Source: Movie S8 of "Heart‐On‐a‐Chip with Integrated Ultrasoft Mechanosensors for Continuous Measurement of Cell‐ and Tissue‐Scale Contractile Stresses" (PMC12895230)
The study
The authors seed neonatal rat ventricular heart muscle cells, with some remaining non-muscle cells, in a fibrin/Geltrex gel in an elliptical chamber of a silicone (PDMS) chip. The gel compacts into a tissue strip anchored on two flexible pillars. Pillar deflection is used to estimate tissue-scale force, and soft fluorescent beads embedded in the gel to estimate local stress.

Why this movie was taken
It is the untreated control for the drug tests, recorded before norepinephrine (a beta-adrenergic agonist) and later blebbistatin (a myosin inhibitor) were added. Bright-field, inverted microscope, 5x objective, filmed on the chip; one panel, no fluorescent marker. Fibrin concentration, culture day and frame interval are not stated for this movie. A small scale label in µm is at the lower left, hard to read (possibly 250 µm).

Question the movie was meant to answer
What movement, if any, does the tissue show before any drug, and how large, frequent and regular is it?

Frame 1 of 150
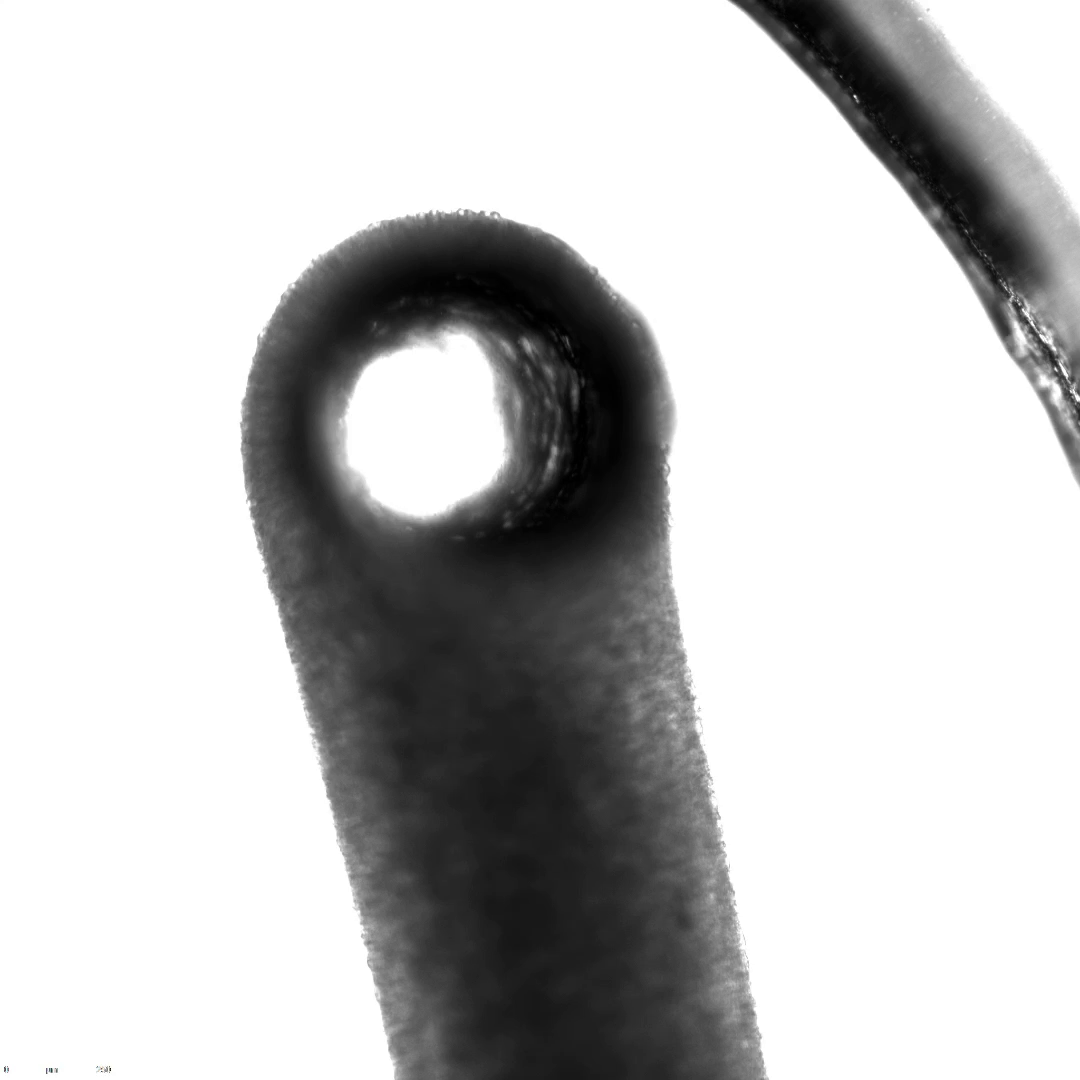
The heart cells have compacted their fibrin/Geltrex gel into a dense strip that loops around one flexible PDMS pillar, the clear round opening; the strip runs out of view, presumably toward the second pillar. The gel has pulled well away from the curved chamber wall, and its edges are sharply bounded, with small rounded bumps that are probably surface cells. This compaction is usually driven largely by non-muscle cells pulling on the matrix, while the pillars resist and hold the strip under lengthwise tension. Curved streaks on one side of the opening could be texture on the wall of a leaning pillar, or cells and fibres wrapped around it.

In neonatal ventricular muscle, spontaneous action potentials admit calcium, which triggers further release from the sarcoplasmic reticulum and frees actin for myosin. Gap junctions spread excitation, so coupled cells can shorten together and bend the pillars inward; calcium reuptake and pillar recoil then restore length. This untreated recording asks whether such beating occurs, and how large and regular it is, before norepinephrine and blebbistatin.

For now the strip is intact and anchored, probably under resting tension. One still cannot show whether it is relaxed, mid-beat or quiescent, nor whether the off-centre opening reflects pillar bending or just viewing angle.

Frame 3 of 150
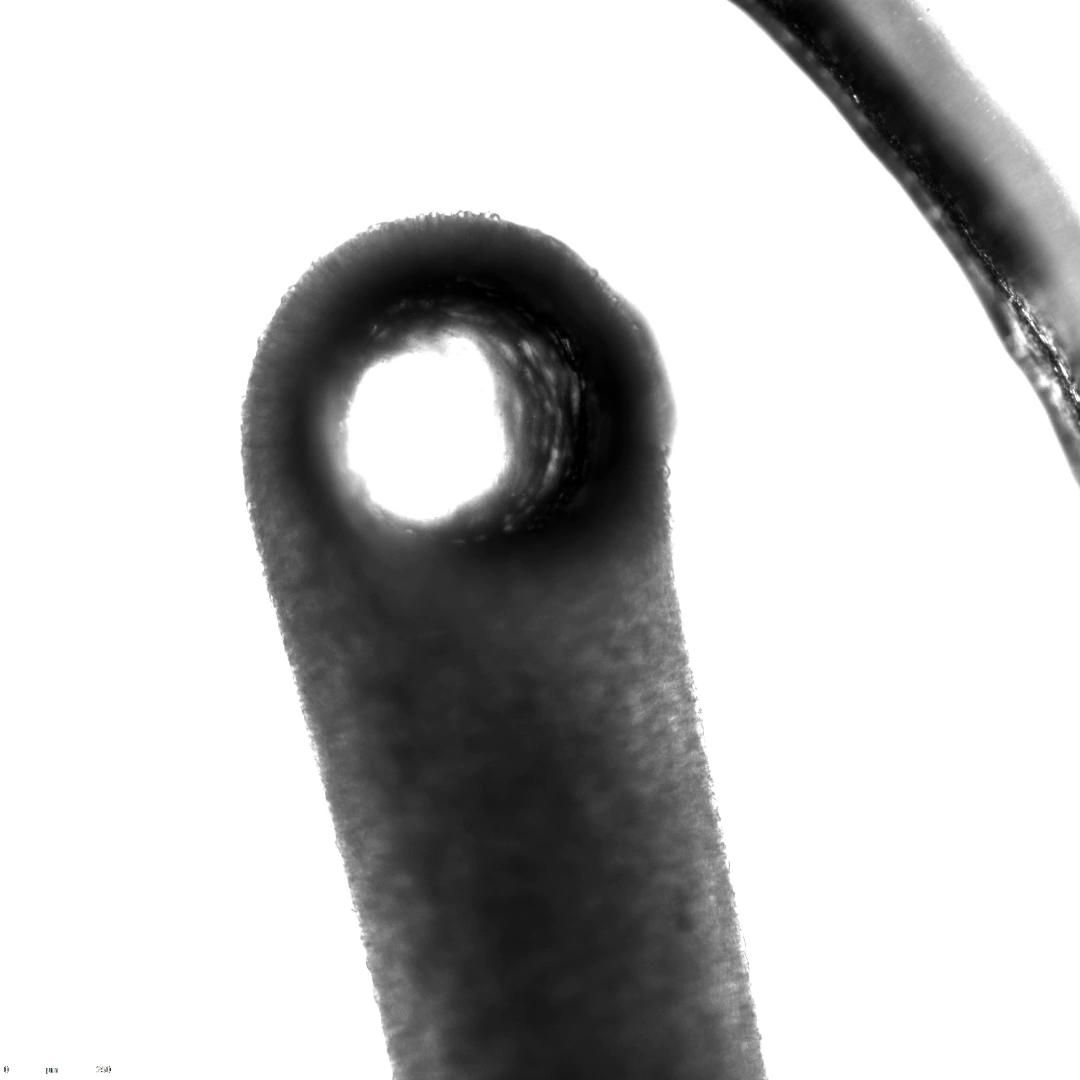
The strip is shortening: the pillar opening and the tissue around it have been drawn along the strip's axis, toward the out-of-view end, by more than 2% of the opening's width, while the chamber wall stays put. Stage drift would have moved both, so the tissue is probably pulling its flexible anchor inward. The opening keeps its size but moves nearly twice as far as the far outer edge of the loop, which suggests that the pillar is tilting and the tissue around it deforming, rather than the whole end sliding rigidly. The strip beside the pillar follows in the same direction, less so farther along, and its two edges spread slightly apart, as expected of muscle that shortens at nearly constant volume.

The likely driver is active cardiomyocyte force, with calcium released in coupled cells letting myosin pull on actin and the matrix passing that pull to the pillar. The whole step falls between two consecutive frames, and gradual compaction by non-muscle cells would normally be far slower, but the frame interval is unknown. Without a return to the starting position the event is not yet shown to be a beat; rate and regularity remain open.

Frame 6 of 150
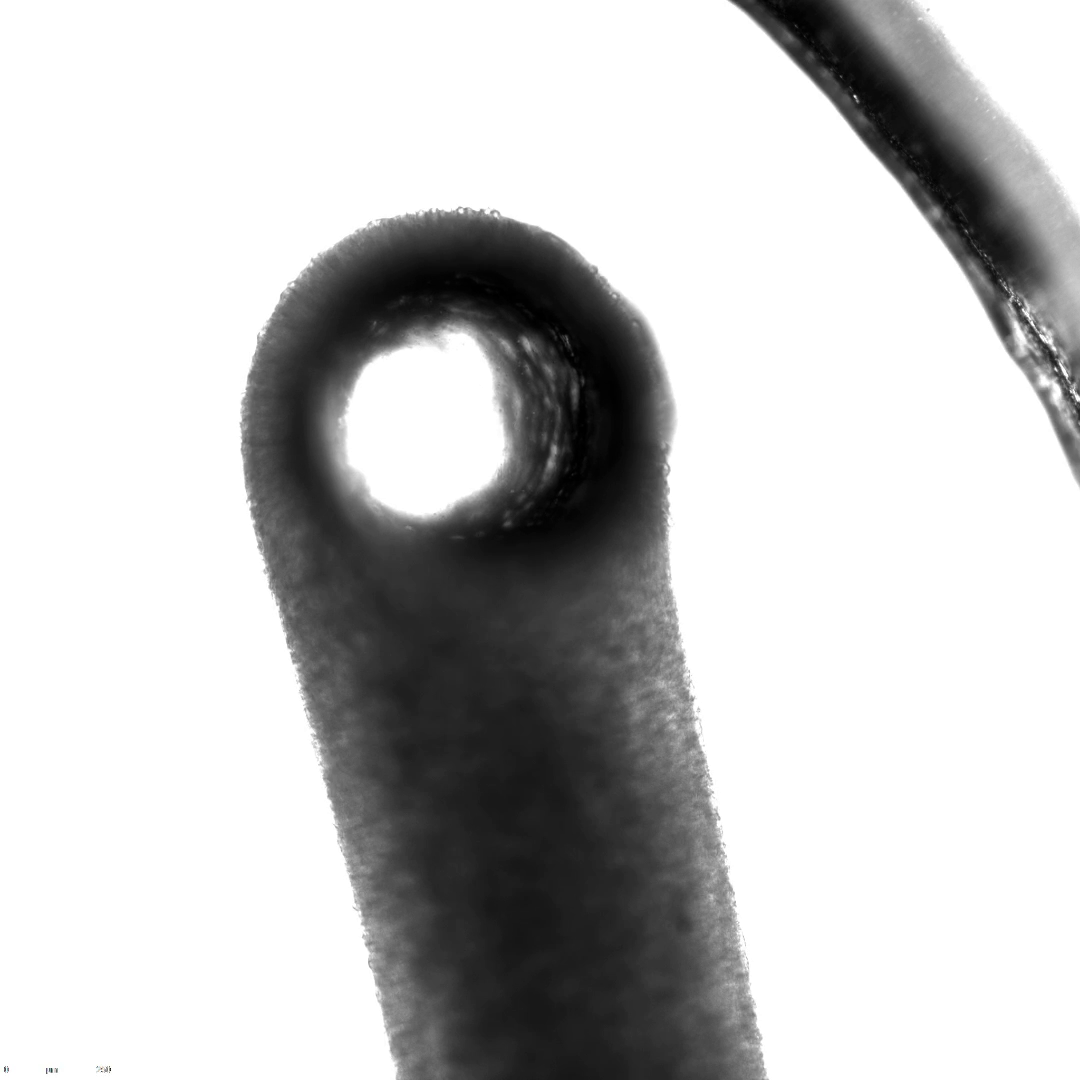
The strip is now relaxing. The pillar opening and the loop of tissue around it have moved back away from the strip's out-of-view end, reversing the earlier pull, while the chamber wall stays still. The tissue holds near its shortened position at first, and most of the return comes in the last two frames, so this looks like the falling phase of a beat. That reversal argues against a slow creep, because gel compaction by non-muscle cells would not undo itself this way. The pillar has also gone back beyond where it stood in the first frame, so the recording opened with this beat already under way.

Underneath, the cardiomyocytes are probably pumping calcium back into the sarcoplasmic reticulum and out through the sodium-calcium exchanger. As calcium leaves troponin, fewer myosin heads stay bound to actin, and the bent pillar and stretched matrix pull the strip back toward its resting length.

The excursion is only a few percent of the opening's width, a modest untreated twitch. One cycle cannot show rhythm, and whether the pillar has fully recoiled is unclear.

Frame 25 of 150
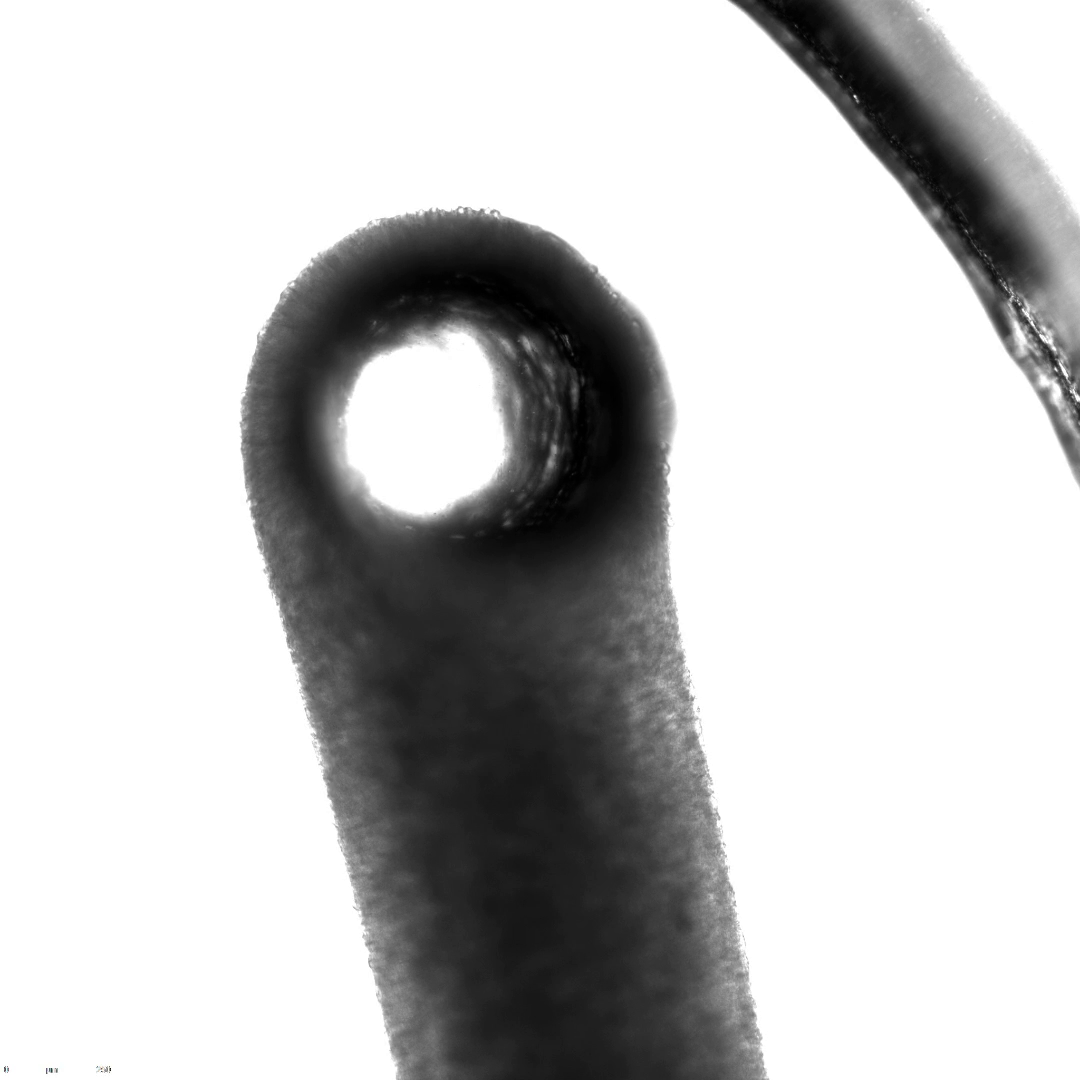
The strip is resting between beats. The pillar opening and the loop first settle outward by a last 0.3% of the opening's width within two frames, then hold almost still, with no second pull. A faint outward creep, only about 2% of the peak excursion, fades over the next ten frames or so. Recoil was therefore nearly but not quite complete at the last note, and the slow remainder could be viscous recovery of the fibrin matrix or a few cells relaxing late.

The quiet period is already two to three times as long as the twitch, so the tissue is giving separate beats rather than continuous contraction or rapid fluttering, although a very small or local twitch could go unseen. During this pause the cardiomyocytes probably keep cytosolic calcium low, with troponin-tropomyosin blocking most myosin binding, while the sarcoplasmic reticulum stays loaded. Any spontaneously active cells would be drifting slowly toward threshold. The strip remains taut, probably from matrix and non-muscle cell tension. The rate and regularity cannot be judged until another beat arrives.

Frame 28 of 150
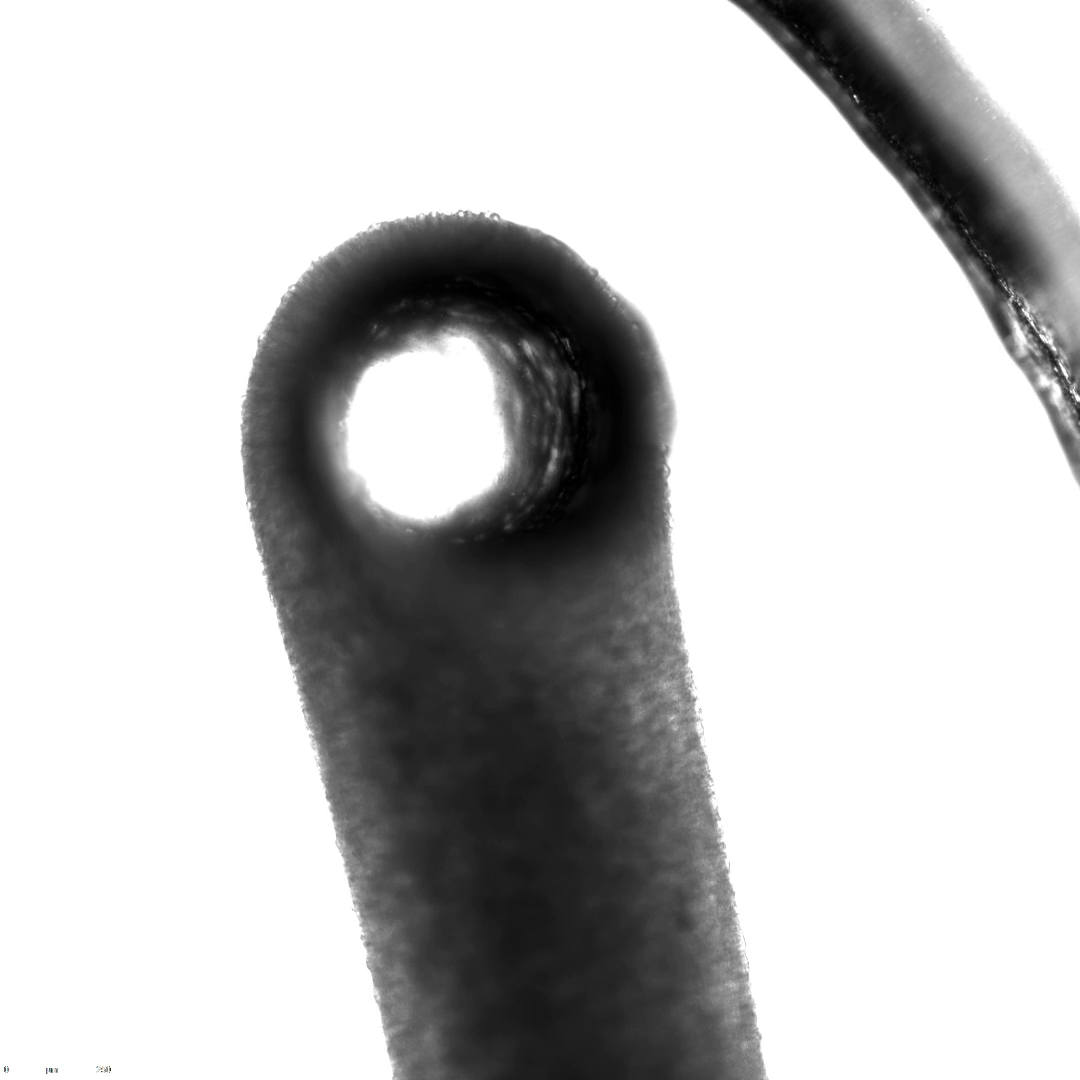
The strip has begun a second beat, and the muscle at this end shortens first. One frame after the last note, the loop around the pillar is already drawn slightly inward while the visible far part of the strip slides toward the pillar, so the tissue between them is contracting. Two frames later the pillar opening has been pulled about 3% of its width toward the out-of-view end; the outer loop follows slightly less, the far strip has reversed to move the same way, and the chamber wall stays still. This order suggests that excitation reaches this end early and the out-of-view muscle joins in afterward, though stiffness or twitch speed that differs along the strip could do the same.

The direction and approximate size match the first pull, which suggests the coupled cardiomyocytes are repeating much the same calcium-triggered contraction, with the sarcoplasmic reticulum refilled during the pause. Both edges of the strip move outward, widening it by 1 to 1.5% near the pillar, as expected if muscle shortens at nearly constant volume.

The two onsets are about 25 frames apart, consistent with a spontaneous pacemaker-like source, although pacing is not ruled out. One interval cannot establish regularity, and without the frame interval it gives no rate; the peak may not have been reached.

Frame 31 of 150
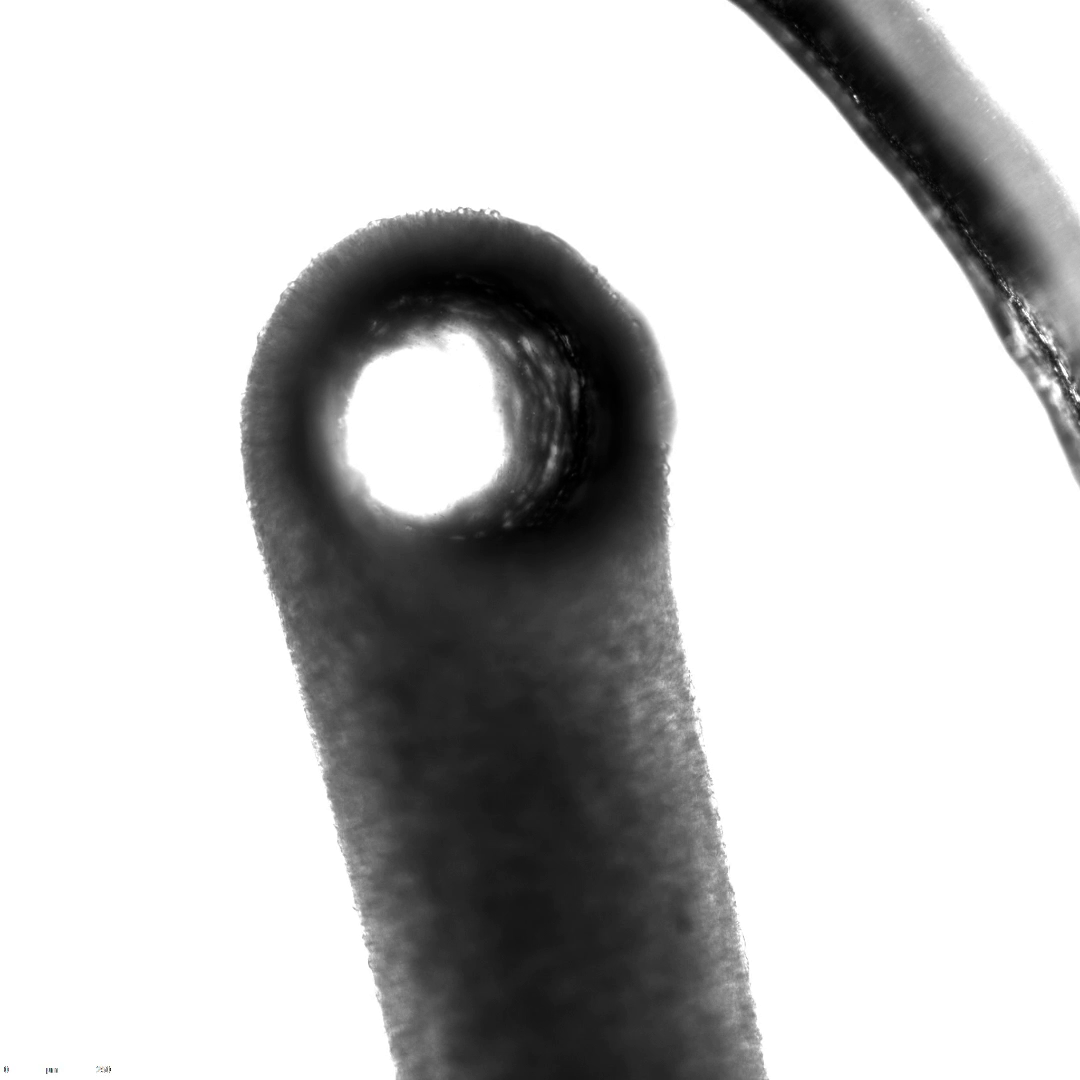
The strip is relaxing from its second beat. In the first frame after the last note the cardiomyocytes pull the pillar somewhat further, to about 3.6% of the opening's width, so the peak falls there. The pillar opening and surrounding loop then move back outward over the last two frames, by about 3% of the opening's width, while the chamber wall stays still. The far part of the visible strip gives way later: it is still drawn away from the pillar during the first frame of recoil. This end, the first to shorten, is therefore also the first to relax, which fits a contraction that passes along the strip.

The rise and release closely repeat the first twitch about 25 frames later. Similar timing and size suggest that calcium release and removal, and the share of cells recruited, changed little between beats, though coarse sampling could hide small differences. Two matching beats still cannot establish a regular rhythm.

The relaxation is a useful baseline: in heart muscle generally, beta-adrenergic signalling speeds calcium reuptake by phosphorylating phospholamban [PMC8333238], so norepinephrine might shorten this phase as well as strengthen the pull. Later rest frames must confirm full recoil.

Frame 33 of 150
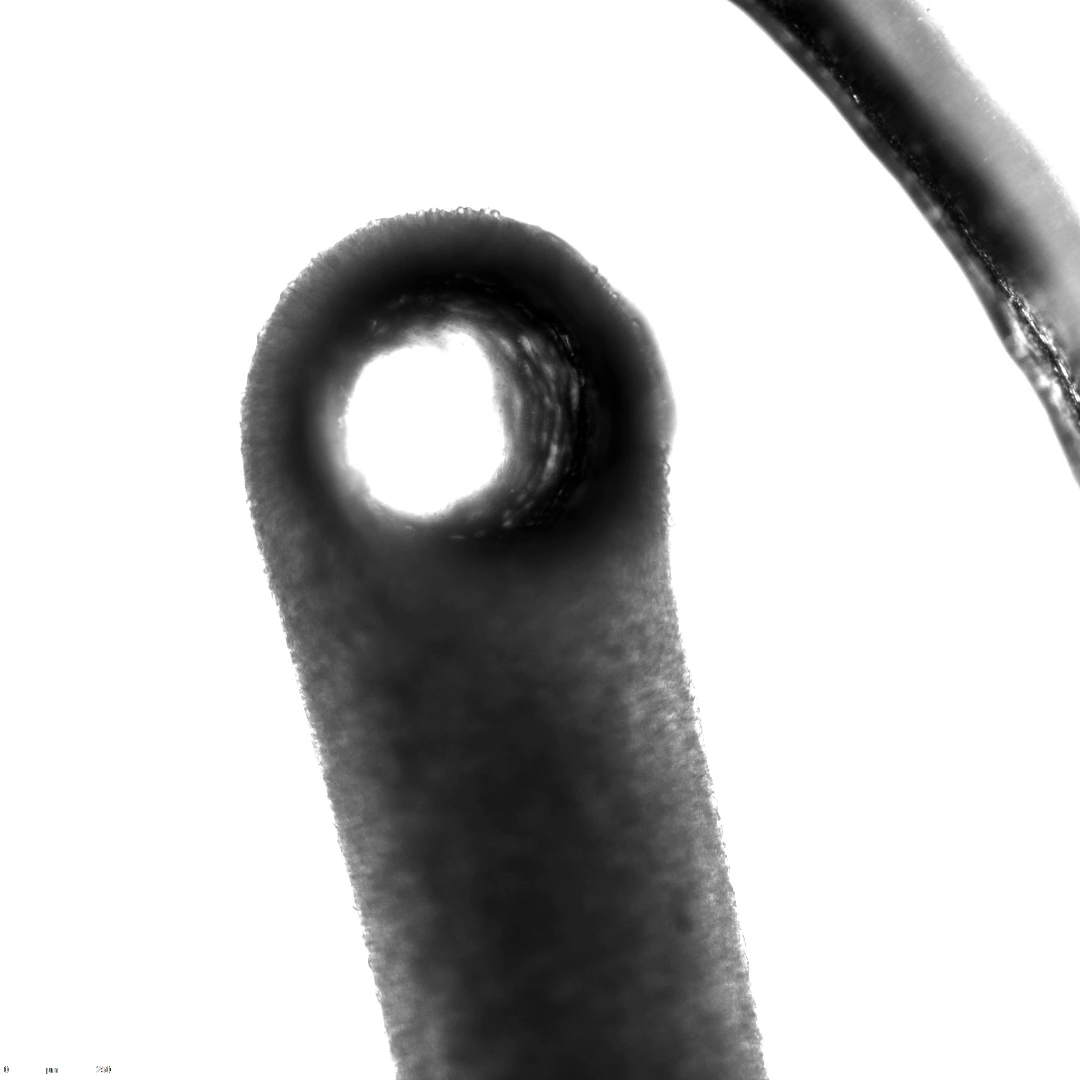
The strip has almost settled after its second beat. The pillar opening moves outward by only another 0.4% of its width over these two frames, and the loop and strip edges follow; about 4% of the peak excursion remains. The tissue therefore gave up nearly all of its active pull in the fast release already described, leaving at most a faint slow tail. This supports near-complete recoil, with no sign of tension building up from one beat to the next.

Such a clean stop suggests that calcium was cleared promptly and nearly in step across the coupled cardiomyocytes; many cells relaxing late would probably have kept the pillar partly bent. What small displacement there is could equally come from viscous recovery of the fibrin matrix. The pillar was clearly displaced for about five frames, and the twitch took about seven from its first faint movement to near rest, much like the first. Whether a third beat follows after a similar pause will test the rhythm.

